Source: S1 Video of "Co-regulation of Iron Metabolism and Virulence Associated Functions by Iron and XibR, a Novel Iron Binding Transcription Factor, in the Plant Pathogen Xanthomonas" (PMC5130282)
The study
The authors study how Xanthomonas campestris pv. campestris, a bacterium that infects cabbage, responds to iron availability, and what the regulator XibR does in that response, using mutants, gene expression, DNA-binding, motility and plant infection assays.

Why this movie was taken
It is the rich-medium (iron-replete) condition in a set of three; the others are low-iron medium (with the chelator 2,2'-dipyridyl) and low-iron medium with FeSO4 added. Wild-type strain Xcc 8004 was grown in liquid PS medium to mid-exponential phase, stained with Syto9 (green, a fluorescent stain for the bacterial cells) and placed in a glass-bottom chamber containing PS medium with 0.3% agar. Single field, epifluorescence microscope, 100x oil objective. The caption gives a 300 ms frame interval and 4 min total recording, which do not agree for 250 frames, so real timing is uncertain. No clock or scale bar is mentioned.

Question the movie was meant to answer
Do individual wild-type bacteria move in PS medium, and if so how fast, for comparison with the other two iron conditions?

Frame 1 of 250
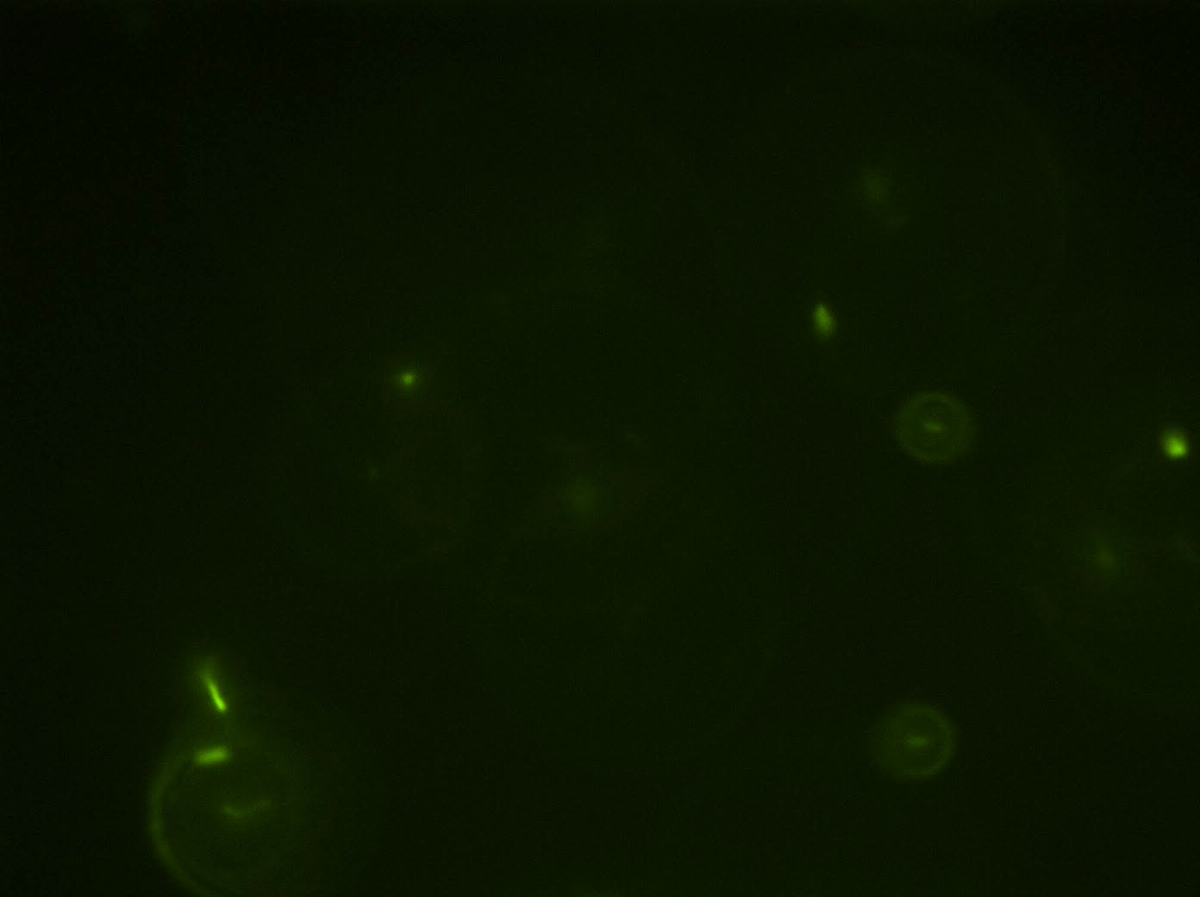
Xanthomonas campestris pv. campestris is a rod-shaped cabbage pathogen that swims by rotating a single polar flagellum, driven by ions flowing through the motor at its base. Iron is both a nutrient and a signal to such bacteria: respiratory enzymes need it, and its supply can alter gene expression, including, in many species, motility genes. This experiment asks whether wild-type cells swim in iron-replete PS medium, where they have little need to scavenge iron, as the reference for the chelated and iron-restored conditions. The 0.3% agar forms a loose, wet mesh that should let a flagellated cell thread through liquid-filled pores, though it can also trap one.

At the start, the population is sparse and mostly single cells, spread through the depth of the gel. Syto9, which binds nucleic acids, marks the cell bodies but not the flagella. A few cells lie near focus as short rods; compact bright spots are probably rods tilted or seen end-on. The haloed cells sit above or below focus, so their rings are optical rather than capsules or vesicles. Two rods lie close together, perhaps neighbours or recently divided sisters. One frame cannot separate swimming cells from trapped, attached or non-flagellated ones, and Syto9 alone does not report viability.

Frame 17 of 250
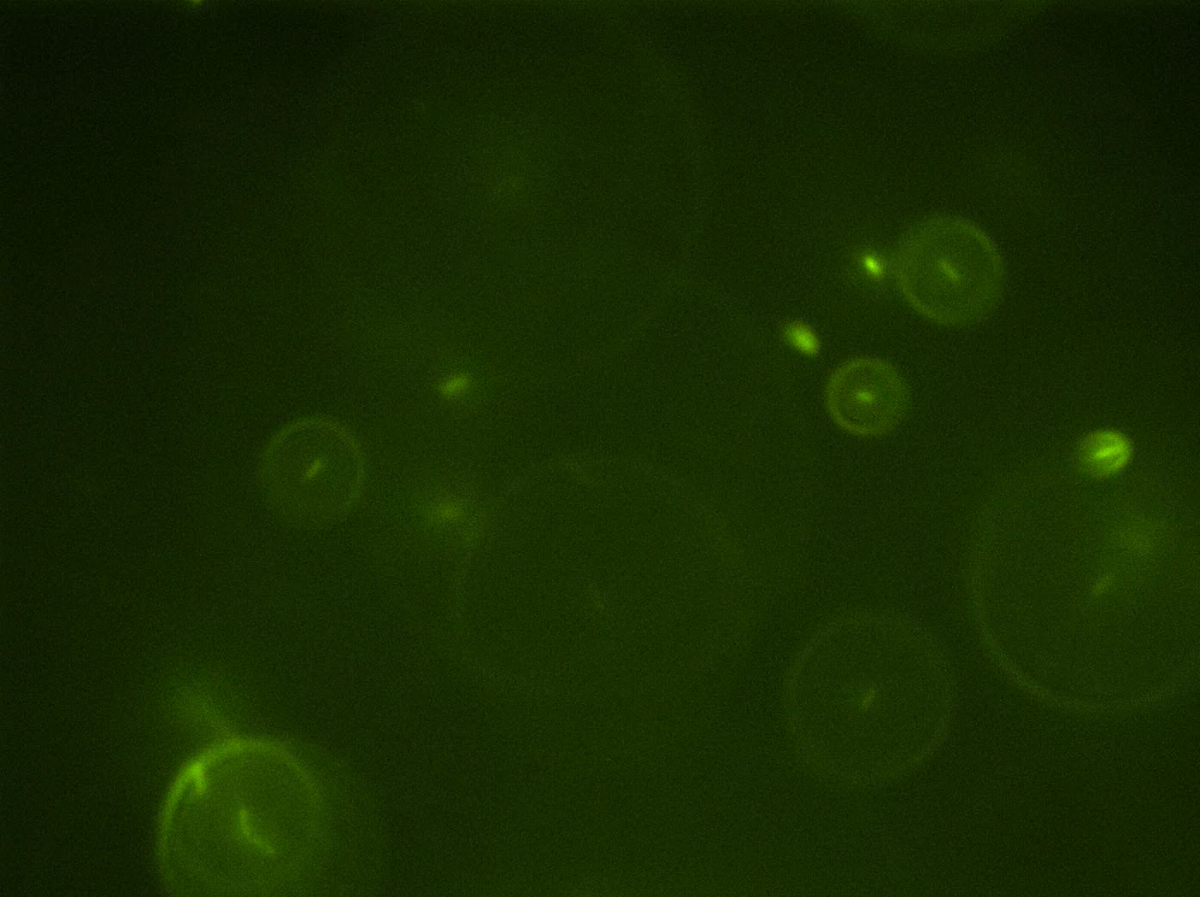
The visible cells mostly jostle rather than swim. Over these frames, about 5 or 15 s depending on which caption timing is right, most move only one to a few body lengths, whereas polar-flagellated swimmers typically cover many body lengths each second. Rods repeatedly turn from side-on to end-on with no sustained run, as expected if water molecules are buffeting them. Some upper-right cells approach focus while a lower one recedes, so they move independently in depth; several also share a slight drift, probably fluid flow. Such free turning argues against tight trapping in agar. The motors may be idle or the flagella absent; Syto9 cannot tell which. One rod appears briefly at the lower edge, too short a track to judge.

The bent, longer body at lower left keeps its V shape as it turns, probably two unseparated daughter cells. The two rods beside it reorient separately, so they are not rigidly joined sisters.

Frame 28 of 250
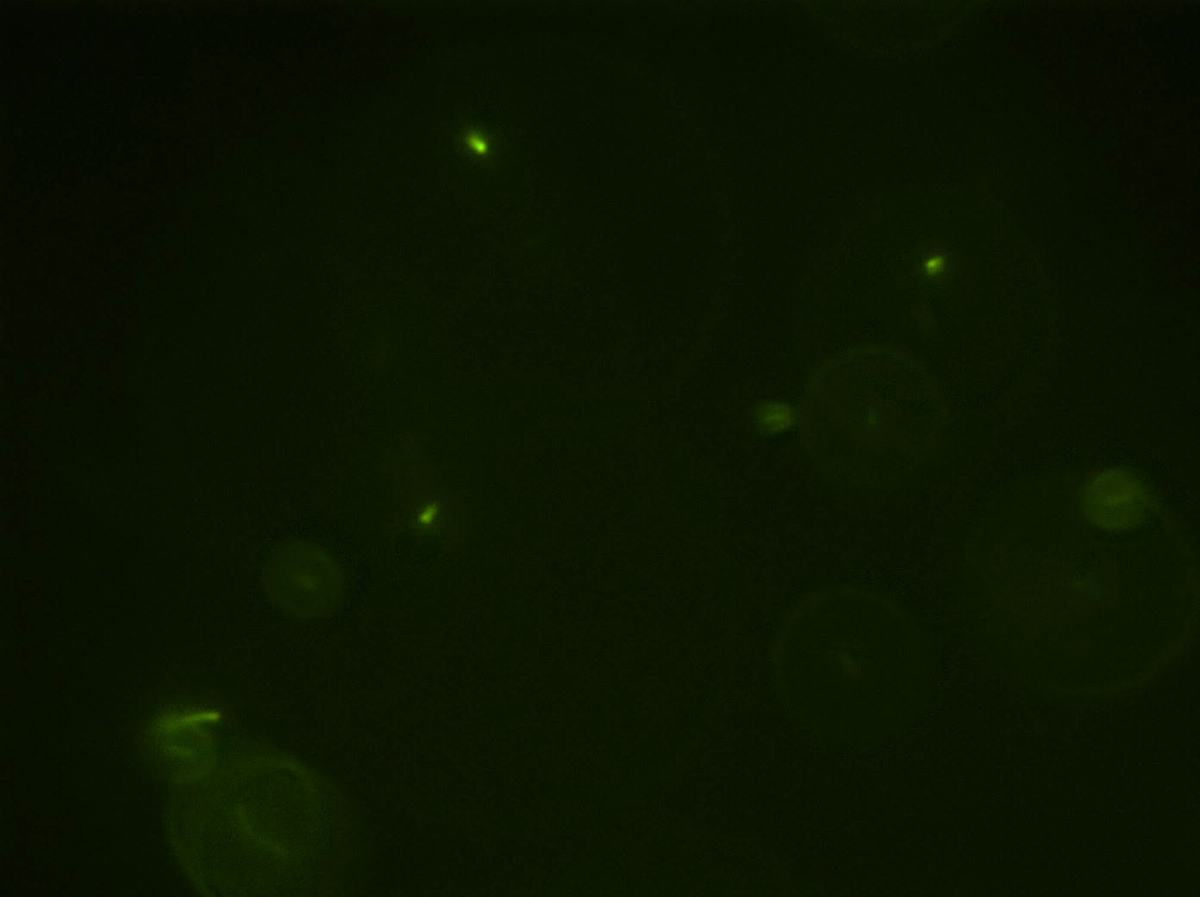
Brownian motion still explains most of this population's behaviour; no cell makes a clear sustained run over these 11 frames (about 3 or 11 s). The bright rod near the right edge moves outward by a couple of body lengths, then returns while continually turning, as buffeting would produce. The rod farthest left shifts a few body lengths one way, but the faint cell at lower right ends up displaced the opposite way, weakening my earlier suggestion of a shared drift.

Cells also move independently in depth: two in the left half sharpen into focus while the one just above the lower of them fades away. The bright cell among the upper-right group blurs out beside its haloed neighbour, then returns to focus as a turning rod about two body lengths away. It can be followed throughout, so this is a slow excursion through depth, not a swim.

The V-shaped body stays bent and nearly in place. The upper of its two neighbours, which had blurred, comes back into focus as a rod about twice the usual length, perhaps a cell close to division. Brightness fluctuates across the whole field, so the dimming is not stain loss.

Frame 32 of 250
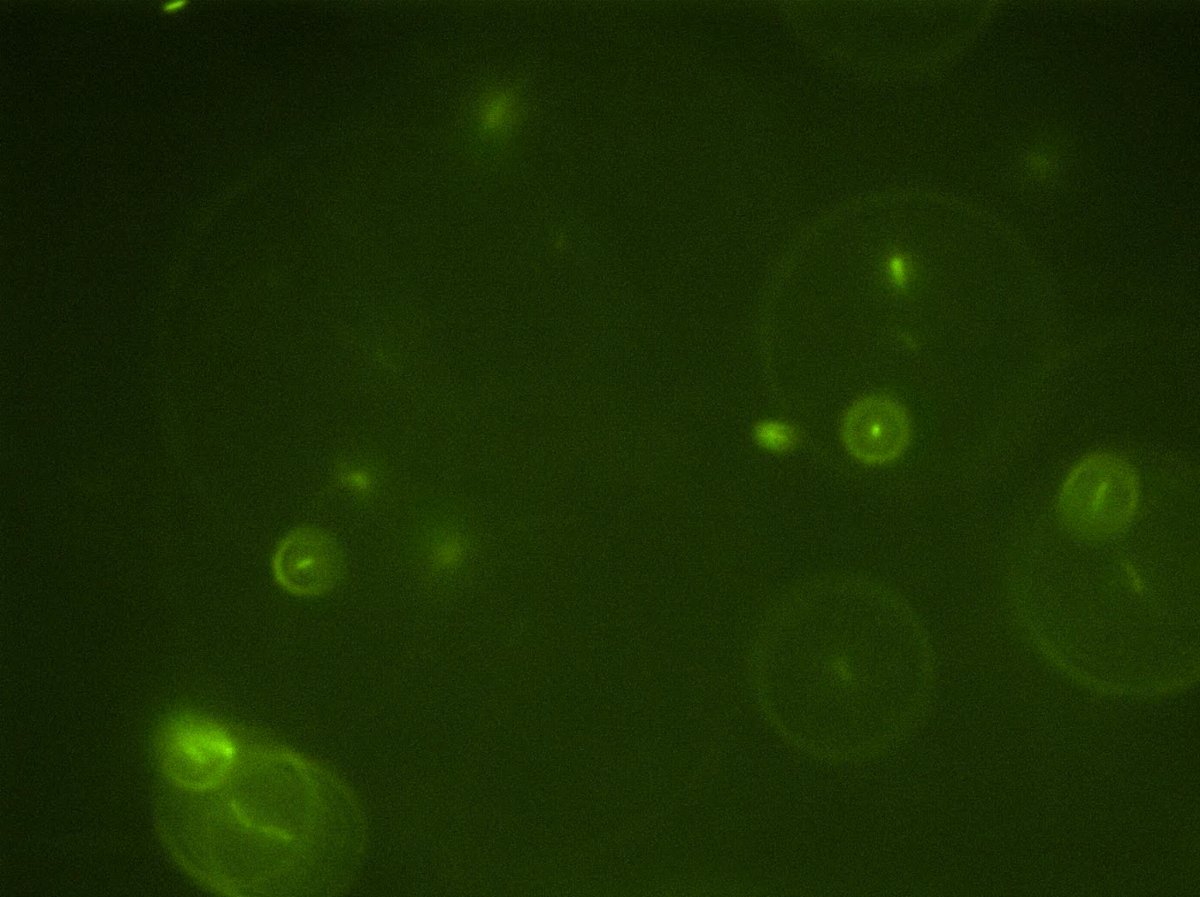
Thermal buffeting still accounts for what these cells do: over these four frames (about 1 or 4 s), none of the cells I can follow makes a run. The upper-right rod shifts only about a body length while alternating between lengthwise and nearly end-on views. In a polar-flagellated swimmer, a working motor would be expected to push the body along its axis. This rod turns freely without gaining distance, so its flagellum is probably absent, idle or ineffective.

The longer rod above the V-shaped body turns slowly at first, then swings and tips through depth. One end stays nearly in place, suggesting a weak tether, although longer bodies also diffuse rotationally more slowly. The V keeps its angle, as still-joined daughters would.

In the left half, one bright rod blurs as it edges right by about a body length, while a fainter neighbour separates from it and slips left. The one in the right-centre group sharpens with little sideways movement, again arguing against common flow. A rod at the top edge appears only at the end, so it could be a swimmer, but has no track. The field-wide brightening does not indicate Syto9 uptake.

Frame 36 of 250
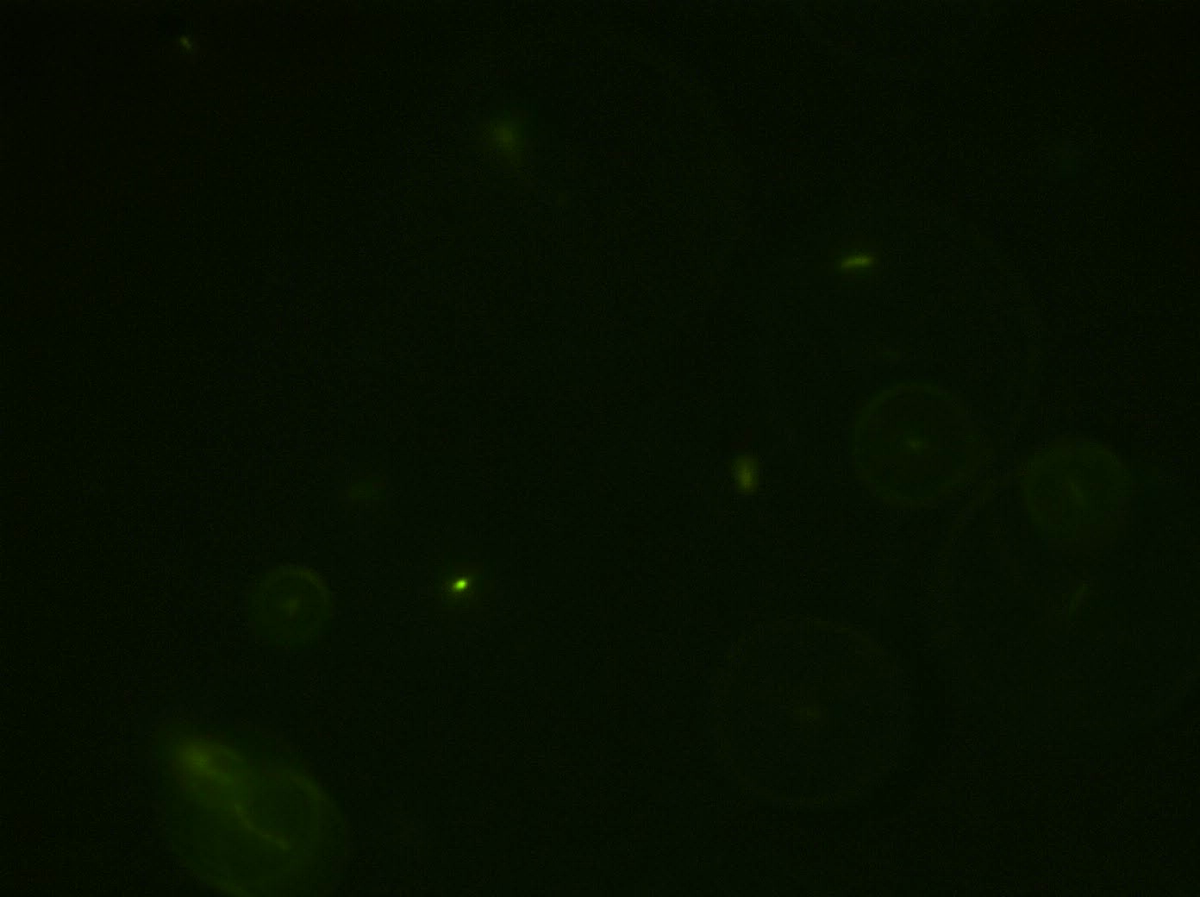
Brownian motion continues to set the pace: over these four frames (about 1 or 4 s), no trackable cell swims. The rod that appeared at the top edge is only about a body length further in, so my suggestion that it might be a swimmer looks wrong. The upper-right rod and the one at mid-field turn repeatedly but shift by roughly a body length, without advancing along their axes.

Many cells, though not all, edge downward by up to about a body length, so a weak flow probably adds to the buffeting. Sideways and in depth they remain independent: the haloed cell beside the mid-field rod moves right and away from focus as that rod moves left, while a blurred cell in the left half sharpens, lies lengthwise, then tips end-on.

The rod above the V also tips through depth with little displacement, which fits a weak tether without proving one. The final field-wide dimming says nothing about cell viability.

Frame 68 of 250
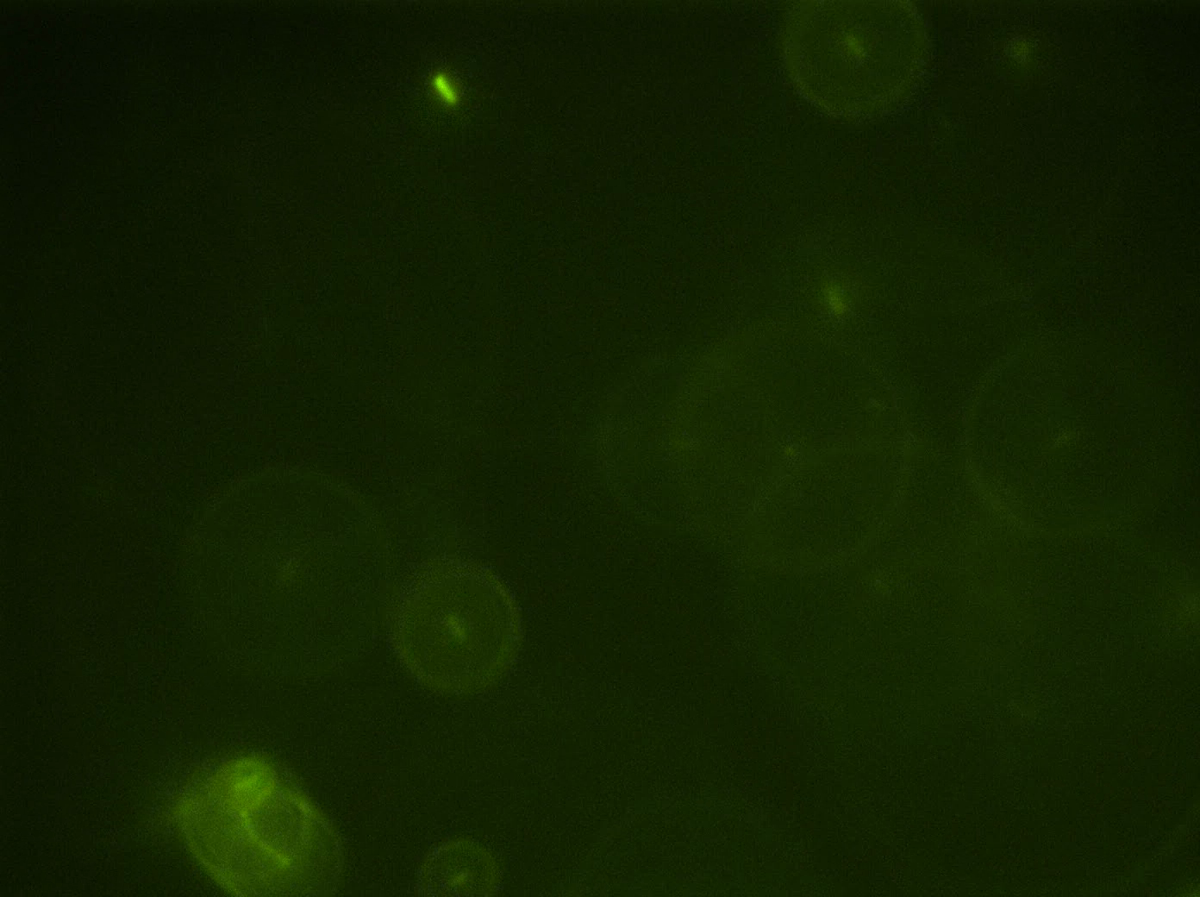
The cells still diffuse rather than swim: over these 32 frames (about 10 or 31 s), those I can follow end only about one to five body lengths from where they began, a distance thermal motion of a micron-scale rod can explain. The upper-left cell comes into focus, then climbs about two body lengths while repeatedly turning. That late climb is too slow and short to indicate propulsion. The upper-right rod ends lower, so the weak downward flow I suggested has not persisted as a shared drift.

Depth movements are also unsynchronised. The rod above and right of the V leaves focus, as do the mid-field and left-hand cells, while one at the top edge approaches it. The right-centre cell first approaches, then recedes.

The two cells above the V part company. The long rod I thought might be tethered slides away and blurs out, so it is probably free. A shorter rod comes into focus in its place, tipping nearly end-on and back while staying within about two body lengths, so a tether or local confinement is now possible only for this one. Cells appearing at the lower edge lack long tracks, so a brief swimmer could still be missed.

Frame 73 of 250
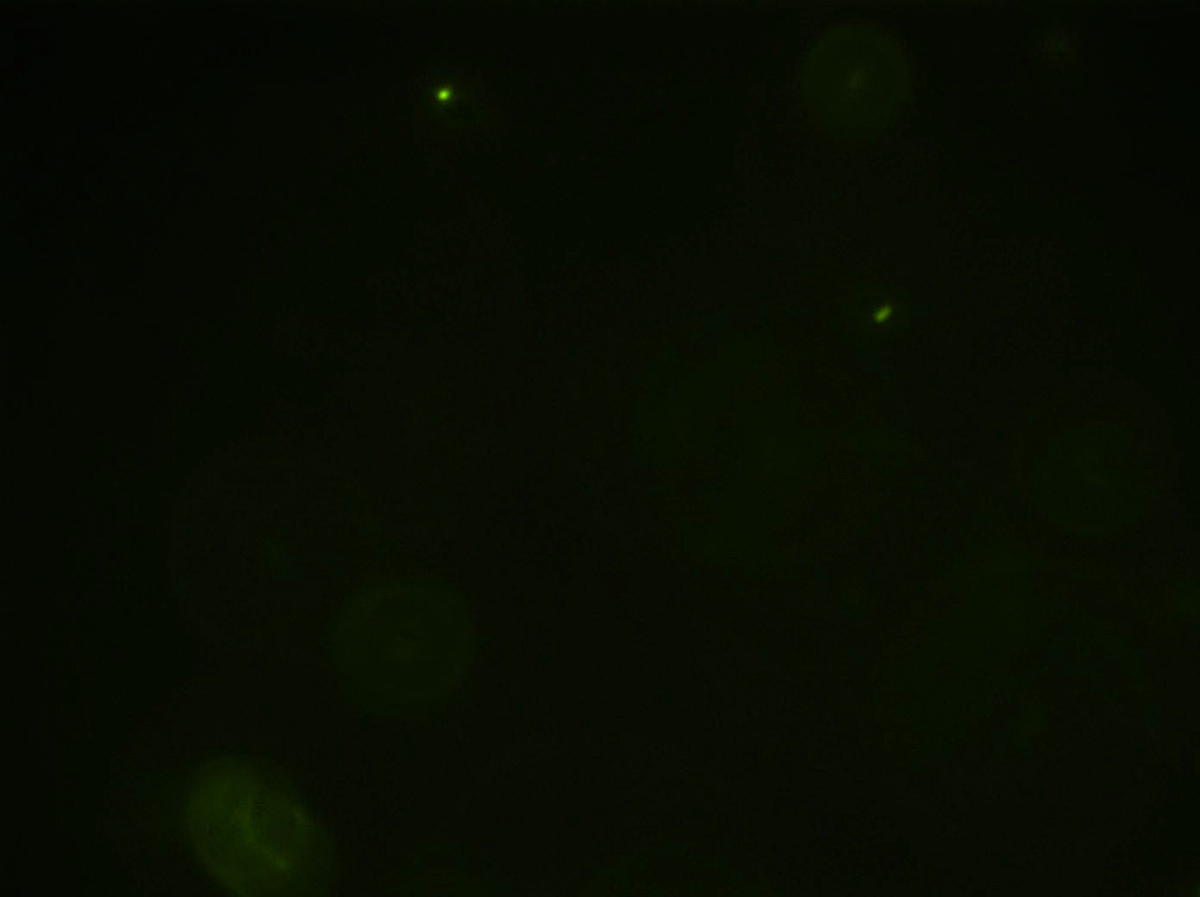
Thermal motion still dominates, although one cell comes closer to a directed path than most so far. Over these five frames (about 1.5 or 5 s), the right-centre rod moves rightward at every step as it sharpens into focus, but gains less than about two body lengths. It also swings from upright to nearly crosswise and over again while its path barely bends. A polar flagellum should drive a cell along its long axis, so this is probably chance diffusion, perhaps with a weak local current, since the far upper-right cell also edges rightward.

The left-centre cell moves the opposite way and finally blurs, which rules out a field-wide drift. The upper-left rod hops up and down by about a body length and finishes almost where it began, so its earlier climb has not continued.

The V-shaped body stays put, but the rod above it can no longer be resolved, leaving the tether idea untested. Most of the field dims together, so this does not show cells losing Syto9.

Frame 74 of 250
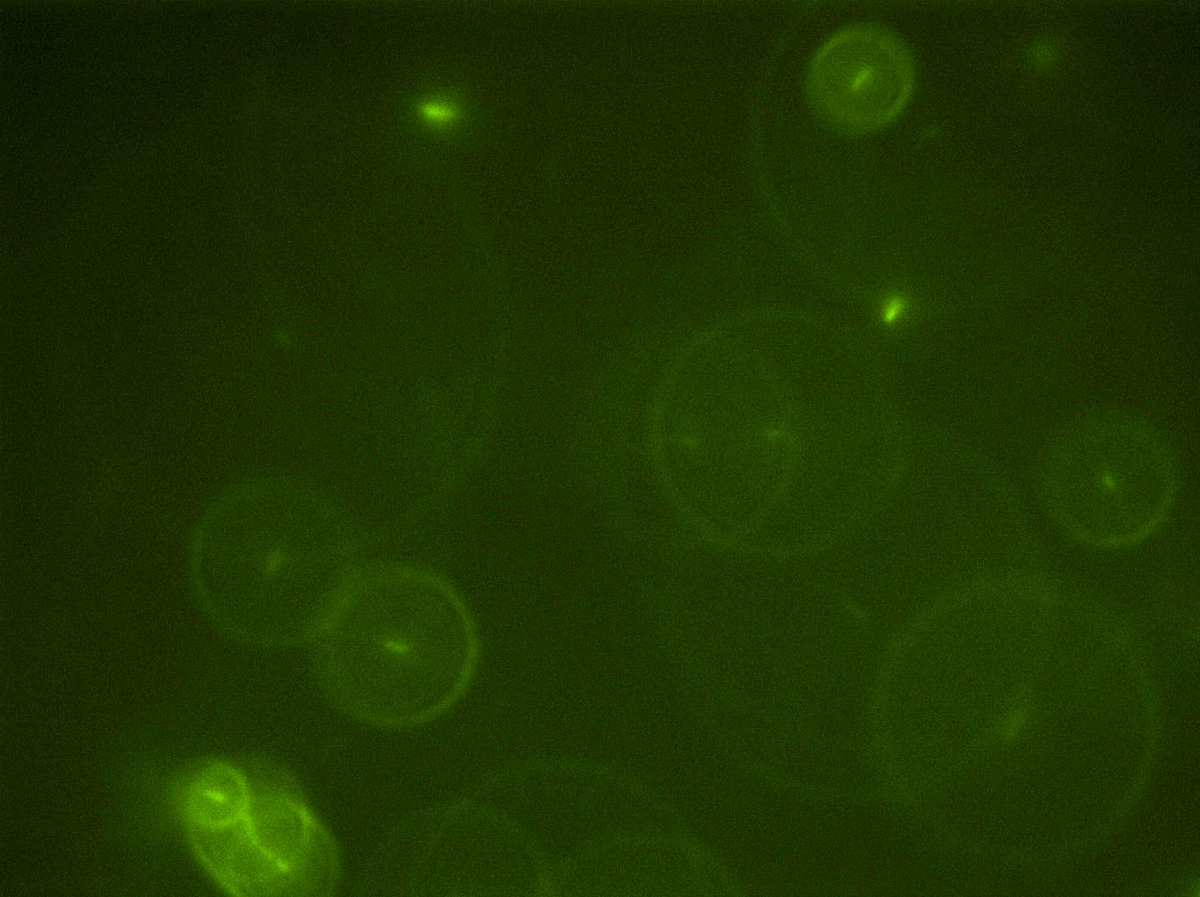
The cells are still being shuffled by thermal motion: in this single interval (about 0.3 or 1 s), each one I can match between frames shifts by roughly a body length or less, far below what a polar-flagellated swimmer normally covers. The upper-left rod drops by about a body length while tipping from nearly end-on to side-on, so it moves across its visible long axis, not along it. The right-centre rod gains only a fraction of a body length, too little to turn its earlier rightward path into a run.

The whole field brightens at once, revealing about a dozen cells that were already present, so this is not Syto9 uptake or arrival of swimmers. The left-centre cell is again a clear rod with a similar-sized halo, so the blurring I reported was probably mostly dimming.

A rod is again resolved beside the upper end of the V-shaped body. If it is the same one, it has stayed close by, consistent with a weak tether or confinement.

